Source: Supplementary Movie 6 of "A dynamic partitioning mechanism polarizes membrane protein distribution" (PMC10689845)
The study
The authors film living Dictyostelium cells, and some mammalian cells, to ask how different classes of membrane proteins are arranged over the plasma membrane while signalling activity changes across it.

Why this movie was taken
It follows cAR1, a chemoattractant receptor that spans the membrane, for comparison with lipid-anchored proteins filmed the same way. The cells co-express cAR1-GFP and PHCrac-mCherry, a sensor that binds the lipid PIP3 and marks membrane regions where the signalling network is active ("front" state). For this kind of recording the methods use giant cells made by electrofusion, with the focus on the surface attached to the substrate, by confocal or TIRF microscopy (which one is not stated for this movie). No drug is mentioned. Left: cAR1, inverted grey (darker means more signal). Middle: PIP3 sensor, inverted grey. Right: merge, cAR1 green and PIP3 sensor magenta. Clock in min:s, 00:00 to 24:16, about 7 s per frame. Scale bar 10 µm.

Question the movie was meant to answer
How is cAR1 distributed over the substrate-attached membrane over time, and how does this relate to the PIP3 signal?

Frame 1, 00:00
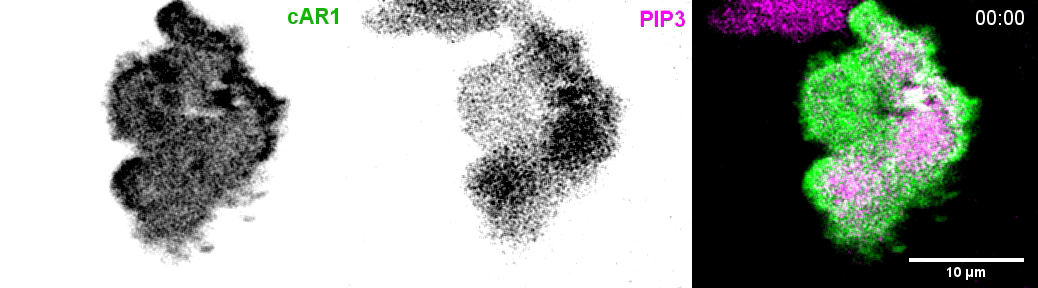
The system is the substrate-attached membrane of a Dictyostelium cell, about 16 by 22 µm and probably one of the electrofused giants. Its Ras/PI3K network is excitable. In other work on such cells, patches of membrane switch spontaneously into a front state: PI3K makes PIP3, PTEN leaves, actin assembles, and the patch spreads as a wave before the membrane returns to the back state. PHCrac-mCherry moves from cytosol to membrane where PIP3 rises, so it reports front regions above a cytosolic background. cAR1, the cAMP receptor, crosses the bilayer seven times. The experiment asks whether cAR1 redistributes as front regions come and go, as some lipid-anchored proteins might, or ignores them.

The membrane is already divided into states. PHCrac is concentrated in two broad domains, in the right-hand and lower-left lobes, while the upper-left lobe is low in PIP3 and probably in the back state. cAR1 covers both kinds of region, without a clear void matching either PIP3 domain. It is stronger along parts of the margin and slightly in the low-PIP3 lobe; edge membrane folding or uneven adhesion could explain this, so one frame cannot establish exclusion. A small spot bright for both markers probably reflects folded or stacked membrane. The adjoining cell shows PHCrac but no detectable cAR1-GFP.

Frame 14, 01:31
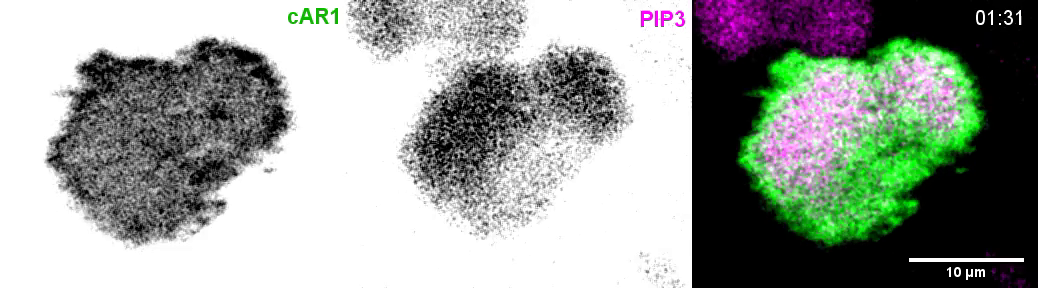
The excitable network has fired as a travelling wave and swapped the membrane states. The two front domains joined into one band, which by about 00:42 filled the lower-left and right parts of the cell and by 01:03 most of the adherent surface. PHCrac then faded on the lower right while the front moved into the upper-left membrane that had been low in PIP3, a shift of several micrometres in under a minute. PTEN returning behind the wave, plus local refractoriness, probably clears PIP3 there; neither is imaged. The cell's left margin also advanced, consistent with front-driven actin protrusion.

cAR1 does not follow this swap. The receptor stays spread across membrane that gained PIP3 and membrane that lost it, without a void travelling with the wave, which weakens the earlier hint of enrichment in the low-PIP3 lobe. Its dark rim persists beside both states, so edge folding fits better than partitioning. The lower right looks greener in the merge mainly because PHCrac has left.

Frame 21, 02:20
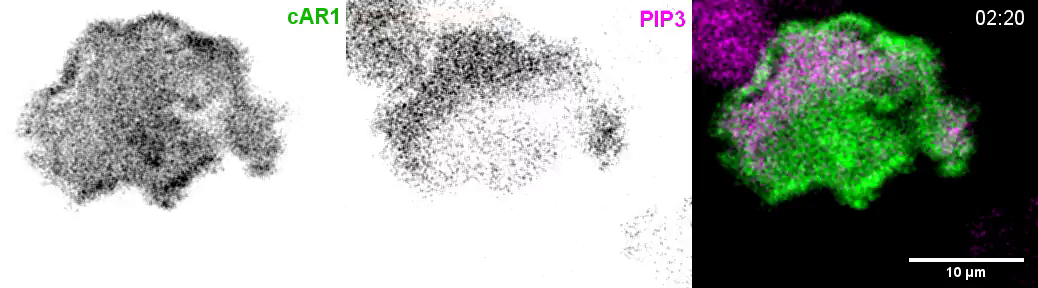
The front wave is running outward into the cell margin, leaving a growing back-state area behind it. By 01:52 the two PHCrac domains had linked into an arc along the upper and lateral margins. The arc's inner edge then swept outward, and by 02:20 it had narrowed and broken, isolating a patch in the right lobe. The membrane beside the arc advanced 2–3 µm at the top and left while the low-PIP3 lower margin retracted, as expected if actin pushes at the front and the cortex contracts at the back; neither is imaged. Both markers dim abruptly after 02:06, so a focus change probably exaggerates the late PIP3 loss.

cAR1 still covers the arc and the cleared membrane, with no receptor-free band following the wave. It is modestly denser in the low-PIP3 centre, so a weak bias, or closer adhesion there, remains possible. The cleft near the right lobe is poor in both markers, suggesting membrane lifted off the substrate rather than receptor exclusion.

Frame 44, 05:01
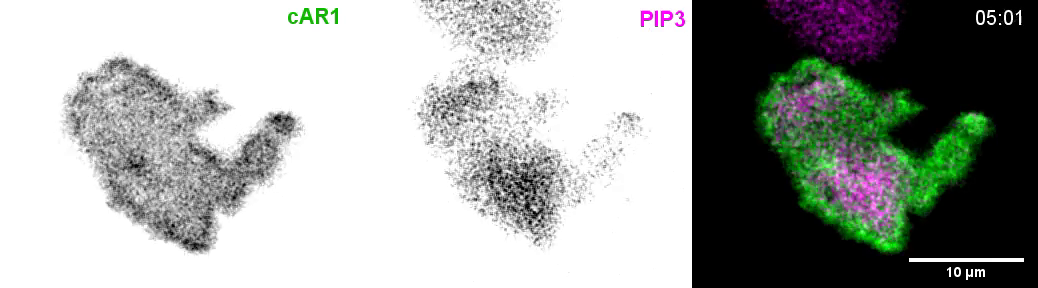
The front survived its run into the upper margin. By 03:16 PHCrac had built up again in the upper lobe as a broad domain with a sharp lower edge, and the front then travelled down the cell while the upper membrane retracted. It filled most of the main body at 04:33, and now persists strongly in the lower lobe and weakly at the upper left, with PIP3 cleared between them. The contact area shrank from about 270 to 160 µm² by 04:12, then spread again behind the front toward the lower end, probably through renewed actin protrusion.

The right lobe became an isolated contact and later rejoined the body as an arm, so an out-of-focus bridge probably linked them, supporting the lifted-membrane reading of the cleft.

cAR1 remains throughout each front domain, but it is clearly paler there for a while, about a fifth to a quarter below the back-state interior from 03:16 to 03:30. The contrast is larger still near 04:20–04:33, when the only back-state membrane left is the dense, contracting part, where folding could concentrate receptor. The strong lower PIP3 patch at 05:01 has lost this contrast: it carries as much receptor as the PIP3-poor interior or slightly more, so PIP3 alone does not make a front pale.

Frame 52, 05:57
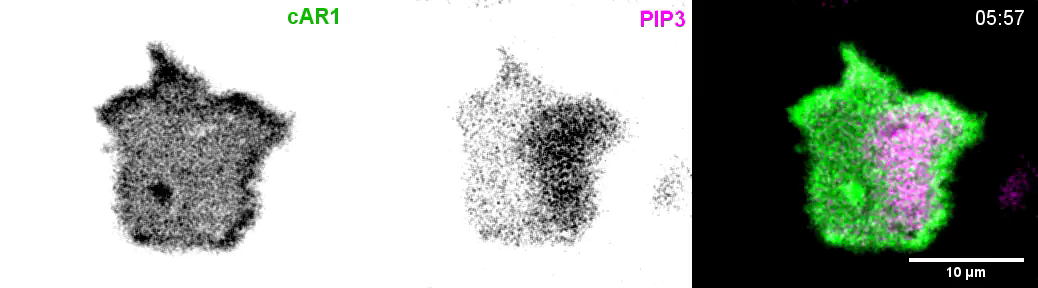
The lower front has won out and turned into a wave moving across the cell. PHCrac first strengthened and spread through the lower body while the weak upper-left domain faded, nearly gone by 05:29. The front then swung up the right flank as PIP3 cleared from the lower left, leaving by 05:57 a front-state right half beside a back-state left half. The membrane spread into the notch beneath the right arm, which shortened and merged into the body, while the upper-left lobe drew in. This fits actin protrusion with the front and cortical contraction behind it, though neither is imaged.

cAR1 gives the clearest comparison so far. From 05:08 to 05:43 the front carries slightly more receptor than the PIP3-poor interior, about 5–15% at matched distance from the margin. By 05:57 it carries slightly less, about 5–10%, with only a shallow gradient across a boundary where PHCrac changes several-fold. A contrast this small that changes sign within a minute supports a near-uniform distribution. The strongest receptor signal lies in rims and shrinking projections, probably folded or stacked membrane. A compact cAR1 spot without a PHCrac patch appears in the back region at 05:57; a fold or internalised membrane could explain it.

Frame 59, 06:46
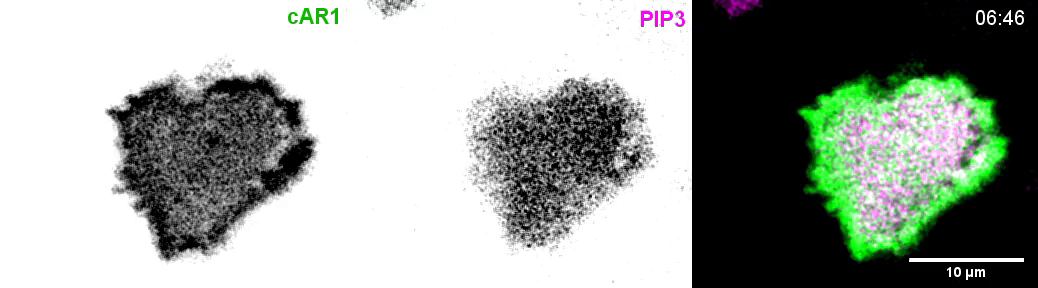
The front has expanded rather than simply moved on: membrane on the right kept its PIP3 while the back-state left half was recruited. PHCrac's boundary advanced leftward first in the upper body by 06:04–06:11, crossed most of the footprint by 06:32, and by 06:46 PHCrac covers nearly all of it. That is about 5–6 µm in under 50 s, probably through positive feedback in the Ras/PI3K network before inhibition catches up on the right. The concave right flank filled out by 06:18, as expected from actin protrusion, while the upper projection and the lower-left corner drew in.

cAR1 is not displaced as PIP3 arrives. Its interior signal stays continuous and even strengthens late, though a focus change could raise it. The compact receptor spot fades by 06:32, so it was a transient fold or vesicle. Small gaps near the right margin lack both markers, suggesting lifted membrane. The rim remains receptor-rich but comparatively poor in PHCrac, so folding is likely there but a local bias is not excluded.

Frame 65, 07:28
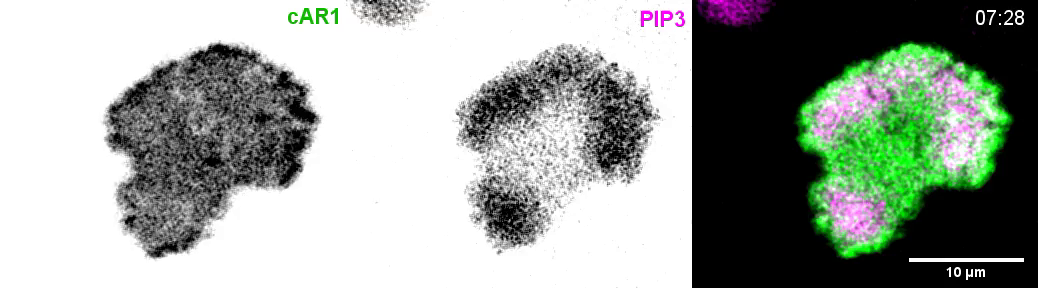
The near-complete front has collapsed from within, leaving two separate front domains around a growing back-state area. PHCrac began to fall along the lower-right margin at 07:00. Clearing then spread through the centre, cut off a patch in the lower lobe by about 07:14, and reached the left margin by 07:28. The remaining arch is thinning at its apex. Delayed inhibition and returning PTEN probably drive the clearing, but the right flank, active for longer, keeps its PIP3, so time since activation alone cannot explain the pattern.

The membrane's shape follows these states: the upper notch filled and the top advanced 2–3 µm beside the arch, while the cleared waist pinched inward, as expected from actin protrusion and cortical contraction.

cAR1 stays continuous across all these regions, with no void matching the arch. It is slightly paler in the lower PIP3 patch, at most a weak bias. Dense receptor clumps on the right margin overlap strong PHCrac, which favours folding over exclusion from fronts.

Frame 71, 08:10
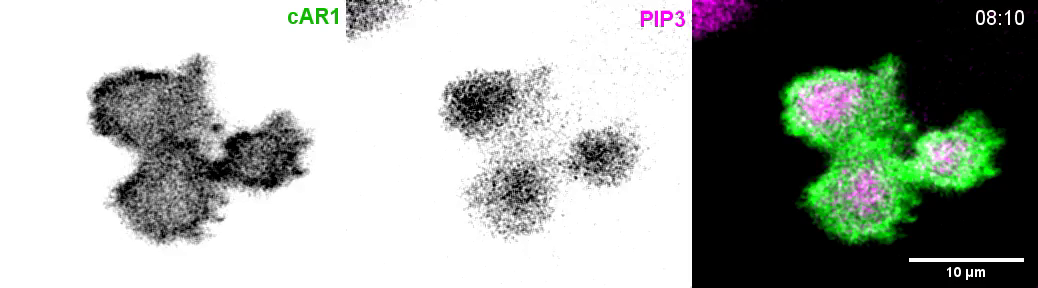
The arch has broken, and three separate fronts now hold the cell out as three lobes while the back-state membrane between them withdraws. PHCrac cleared at the arch's apex by 07:42. The upper-right margin there then retreated several micrometres by 08:03, leaving a deep notch and a right lobe joined to the body by a narrow neck. Actin probably maintains spreading at each front while myosin-driven contraction draws in the PIP3-poor membrane between; neither is imaged. The lower and right PIP3 patches each shrink by about half between 07:42 and 08:10, while the upper-left one stays compact and strong.

cAR1 remains in all three fronts and the necks. It is paler in the centres of the upper-left and lower lobes, where PHCrac is high, than at their rims, so a modest bias cannot be dismissed. However, the PIP3-poor membrane beside the notch also has weak cAR1, probably because it is lifting off, and the receptor-dense neck is probably compressed or folded. A spot bright for both markers on the right lobe at 08:03 is gone by 08:10, consistent with a transient fold.

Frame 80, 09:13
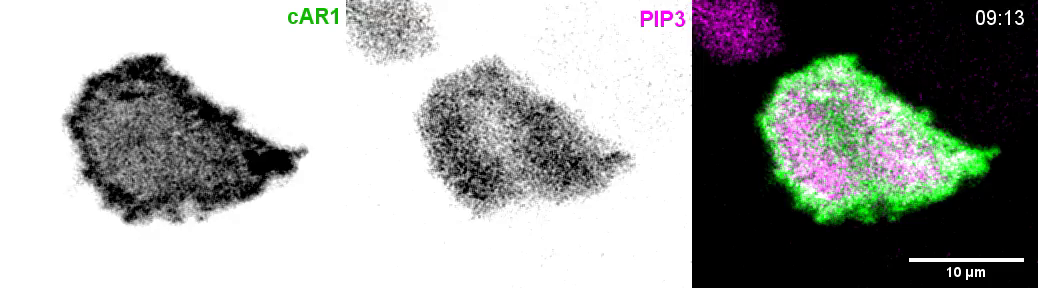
The three fronts have grown into each other and merged. The right front strengthened by 08:24 as its lobe spread back against the body, while PHCrac in the lower lobe cleared distally and concentrated near the junction. These two fronts joined by 08:38, and by 08:52 PIP3 covered most of the footprint. Membrane filled the notches between lobes by 09:06, consistent with actin protrusion from converging fronts. PIP3 then began falling in the centre, leaving two flanking domains by 09:13, probably as delayed inhibition and PTEN return.

cAR1 stays nearly even across the interior, with no clear step matching the central clearing. In the lower lobe, its pale interior extended beyond the shrunken PIP3 patch, weakening the case for a front-related bias. Its dense signal at the joining lobes coincided with strong PHCrac, probably from overlapping membrane; the narrowing right tip may likewise be folded.

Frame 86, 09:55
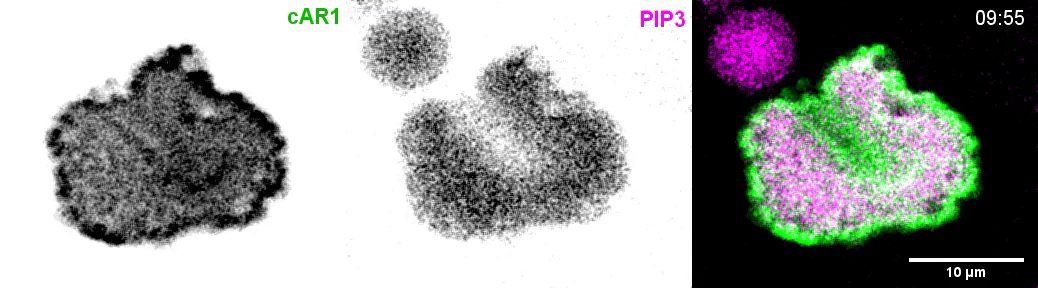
The central back-state zone has opened into a complete stripe, then been partly retaken from one end. By 09:27 PIP3-poor membrane ran from the upper to the lower margin and separated the two fronts. PHCrac then refilled its lower end, joining the fronts into a U by 09:41. The remaining stripe still reaches the upper-left margin at 09:55. Refilled membrane had cleared barely 20 s earlier, so refractoriness there was probably short or incomplete.

Membrane spread about 2 µm at the left and lower margins beside the fronts, and the pointed right tip filled out into a rounded lobe. The margin at the stripe's open end drew in, again consistent with actin protrusion at fronts and contraction between them.

cAR1 crosses the stripe without a sharp step. It is slightly denser there, but that density extends into the PIP3-rich right side, whereas the left front is paler, so PIP3 does not predict it well. The receptor-dense right tip and spots disperse as membrane spreads, supporting folding. At the new upper-right notch, a clump bright for both markers gives way to a gap lacking both, probably membrane folding, then lifting off.

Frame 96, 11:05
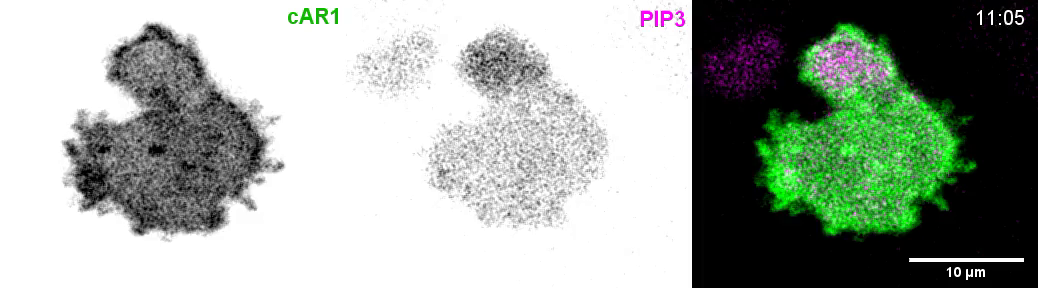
The cell has fallen back almost entirely into the back state, leaving one front in the upper lobe. PIP3 first cleared from the centre toward the right and lower body by 10:16. The lower-left front then collapsed in about 15 s, leaving small marginal patches at 10:30. A PHCrac band along the upper-right margin faded from its right end inward by 10:51. Delayed inhibition and returning PTEN probably end these fronts.

The surviving lobe pushed up about 2 µm, while the cleared body shrank, opened a deep notch beside the lobe, and left a spiky margin, probably retraction fibres from cortical contraction.

cAR1 stays in both states, but by 11:05 the lobe's interior is paler than the body, so a modest front-related bias regains some support. Contraction could also concentrate receptor membrane in the body, and the PIP3-rich marginal band contained dense cAR1. Compact receptor spots in the cleared body lack matching PIP3 patches, suggesting folds or internalised membrane. The adjoining cell's fading PHCrac and shrinking footprint suggest it is lifting off.

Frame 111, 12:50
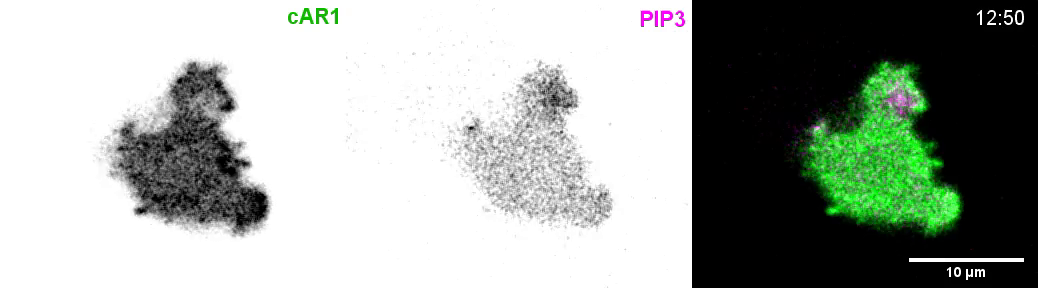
The last front first revived, then shrank to small remnants. PHCrac strengthened and spread across the upper lobe by 11:26. Its strongest part then shifted leftward by 11:54, and by 12:15 it filled a lobe about 12 µm wide. A small patch at the body's lower tip at 11:40 failed to spread. The lobe broadened with the front, as expected from actin protrusion. Most of this PIP3 cleared in about 20 s, leaving a left marginal patch, nearly gone by 12:50, and a lobe remnant 2–3 µm across that persists; delayed inhibition probably ended the rest. The lobe then narrowed to about half its width, while the back-state body kept contracting. Hazy signal beside the neck suggests membrane lifting off.

cAR1 stays present in the front, but its interior is about a fifth to a quarter paler than the body at 11:54 and 12:15, supporting a bias. That paleness partly outlasts PIP3 at 12:36, and contraction could concentrate receptor in the body, so state alone need not explain it. The PIP3-poor, receptor-dense knob at the lower right is probably thickened or folded membrane. The adjoining cell has left detectable contact.

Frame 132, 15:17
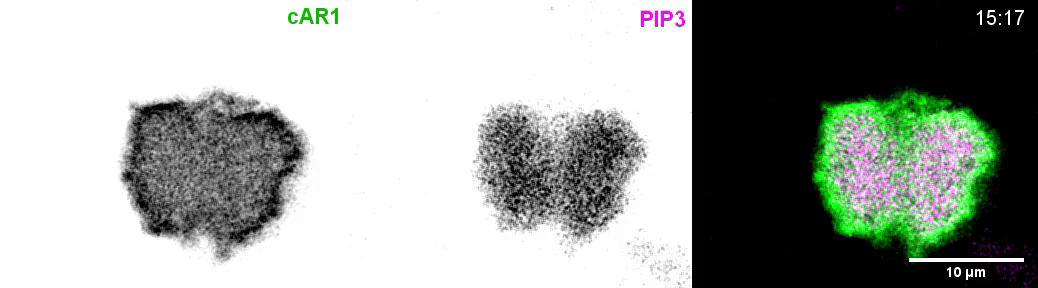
The lobe remnant has reignited the cell. PHCrac strengthened across the upper lobe by 13:39 while the back-state body kept shrinking into a narrow stalk, probably through cortical contraction. The front then spread down into the body, and by 14:56 it formed a transverse band with PIP3 largely cleared from the membrane above. By 15:17 the band had become two flanking domains around a PIP3-poor zone that is deepest at the upper margin. The footprint widened to about 15 µm and absorbed most of the stalk, as expected from actin protrusion, which is not imaged.

cAR1 was paler in the lobe than in the stalk at 13:39, but this contrast largely disappeared as the cell spread. By 15:17 its interior signal crosses both domains and the zone between them without a clear step, so compressed or folded membrane probably explains much of the earlier bias. The receptor-dense, PHCrac-poor rim persists, leaving a local bias there possible.

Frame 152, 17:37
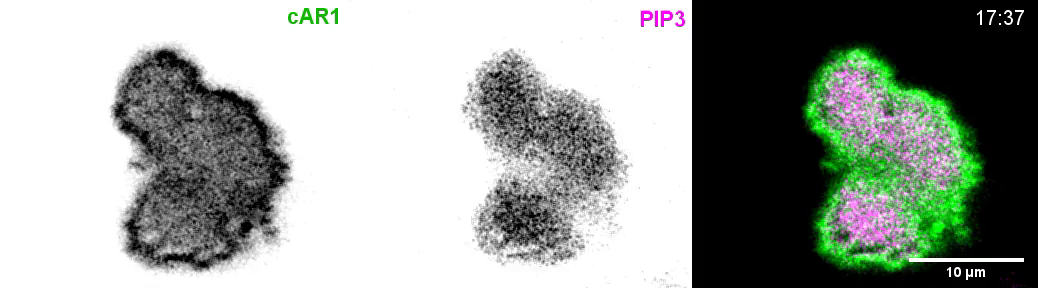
The front has completed one full firing cycle and then reignited from separate sites. The two domains linked below the cleared centre by 15:38, and the arc ran outward as the footprint widened to about 19 µm at 16:06. PIP3 then fell within about 20 s to a left remnant and a small lower-margin patch, probably through delayed inhibition and returning PTEN.

From 16:34 a compact front arose in largely cleared membrane and reached about 4 µm across by 16:48, probably a new excitable event, with smaller patches in the upper projection and lower margin. All three grew; the upper two joined by 17:30. Membrane spread at their lobes while the PIP3-poor left flank and lower right drew in, consistent with actin protrusion and cortical contraction.

cAR1 dims in step with the new interior patch: its core falls about 15% below the back-state interior at 16:34 and 25–30% from 16:48 to 17:02. The patch lies more than 3 µm inside the margin, so rim folding cannot explain this match. A weak bias gains support, though the membrane curving away from the substrate, as in a forming cup, could contribute. Receptor clearly remains, and the deficit falls to under 10% by 17:37.

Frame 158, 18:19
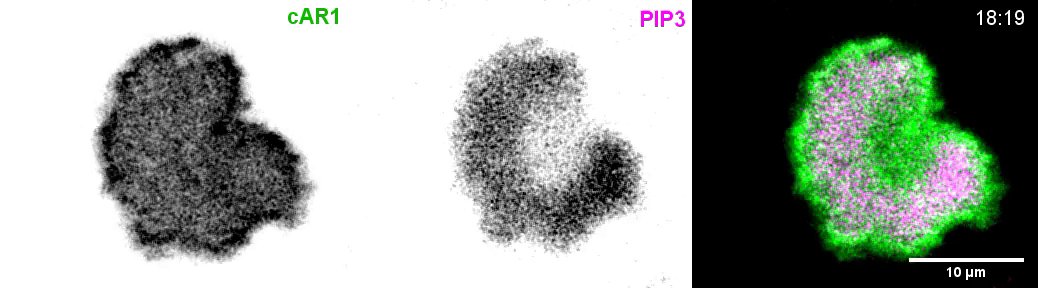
The separate fronts have linked into one C-shaped front around a back-state centre. PIP3 first fell between the upper lobe and the right margin, cutting off a compact right patch by 17:58, probably through delayed inhibition and PTEN return. Meanwhile membrane filled the left notch and PHCrac bridged the upper and lower fronts there. The right patch then strengthened and joined the lower front by 18:12, so this small remnant reseeded activity rather than dying. The left side and right lobe spread about 2 µm, while the PIP3-poor upper-right margin drew into a notch, fitting actin protrusion at fronts and contraction at the gap; neither is imaged.

cAR1 crosses the front and the cleared centre with no clear step at 18:19. The earlier paleness in the lower lobe faded as the cell flattened although PIP3 persisted, weakening the case for a front-related bias. The receptor-dense spot at the notch apex is probably compressed or folded membrane.

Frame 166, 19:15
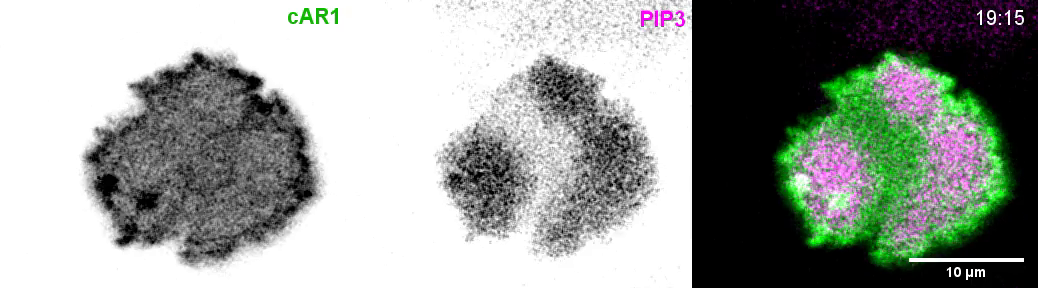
The C-shaped front has broken up, and its surviving ends have reseeded new fronts. PIP3 first fell along the lower-left link by 18:40, then through most of the upper-left arm by 18:54, probably as delayed inhibition and PTEN caught up. This left a left patch, a small patch at the notch's upper lip, and the persistent right flank. Both patches then strengthened and grew. Membrane filled the notch by 19:08, and the upper patch joined the right front across it by 19:15. The PIP3-poor stripe now runs from the upper-left to the lower margin, and both its ends draw inward, consistent with actin protrusion at fronts and contraction between them.

cAR1 crosses the stripe and its flanking fronts without a clear step; any paleness in the fronts is slight. Dense receptor spots within the strengthening left patch also carry PHCrac, suggesting folded or stacked membrane. Faint PHCrac haze above, without detectable cAR1, may be an adjoining cell approaching the substrate again.

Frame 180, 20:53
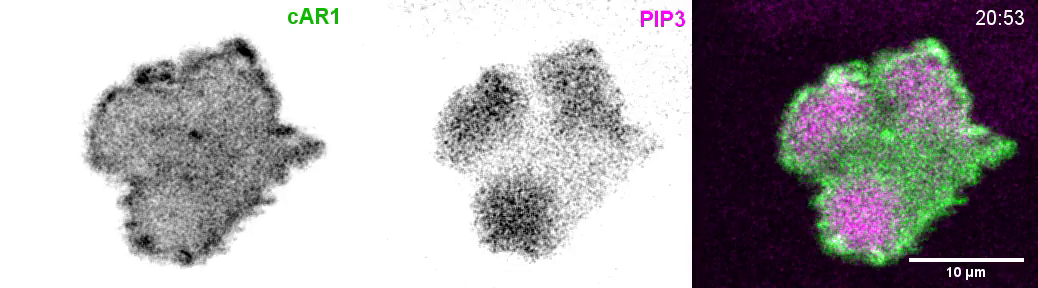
The two flanking fronts have fired fully, then broken into three remnants that now drive separate lobes. PHCrac strengthened and spread on both sides of the stripe by 19:29. PIP3 then fell from the inner edges outward, and by 20:04 the left front had split in two while the lower right had cleared. Delayed inhibition and returning PTEN probably end most of each front. The lower remnant escaped, growing from about 4 to 6 µm across between 20:18 and 20:53, roughly doubling its area, as its lobe extended, probably by actin protrusion. The PIP3-poor lower-right flank drew in, leaving fine retraction fibres and a pointed tip, while a notch separated the upper lobes.

cAR1 remains in all three fronts, but it is about a quarter paler in the core of the lower one and more modestly paler in the upper-left one, as in the left front at 19:50. This revives a weak bias; the upper-right front shows little contrast. A transient loop carrying both markers at 20:39 was probably a ruffle or endocytic cup. The adjoining cell's haze has faded, so it apparently did not establish lasting contact.

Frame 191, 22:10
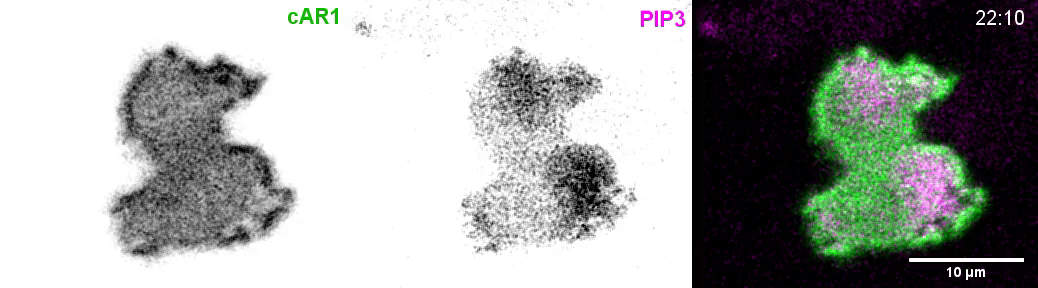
The lower front has fired through most of the lower body and then split, while contraction pinches the cell into two halves. Its PHCrac domain grew toward the right flank to about 11 µm long by 21:42. Its middle then cleared within about 15 s, probably through delayed inhibition and PTEN return, leaving a strong right front and a fading lower-left remnant. The upper-right front shrank early into a small lobe as its PIP3-poor flank withdrew, and notches from both sides narrowed the back-state waist to about 7 µm. The right front spread over the former spiky projection, consistent with actin protrusion.

cAR1 crosses the newly split fronts and the cleared zone without a clear step at 21:56. It remains modestly paler in the upper lobe, so a weak bias is not excluded. The receptor-dense right projection disperses as membrane spreads, supporting folding; the compact waist spot, without a PHCrac patch, is gone by 22:10, perhaps a fold or internalised membrane. Gaps near the lower-right margin lack both markers, suggesting lifted membrane.

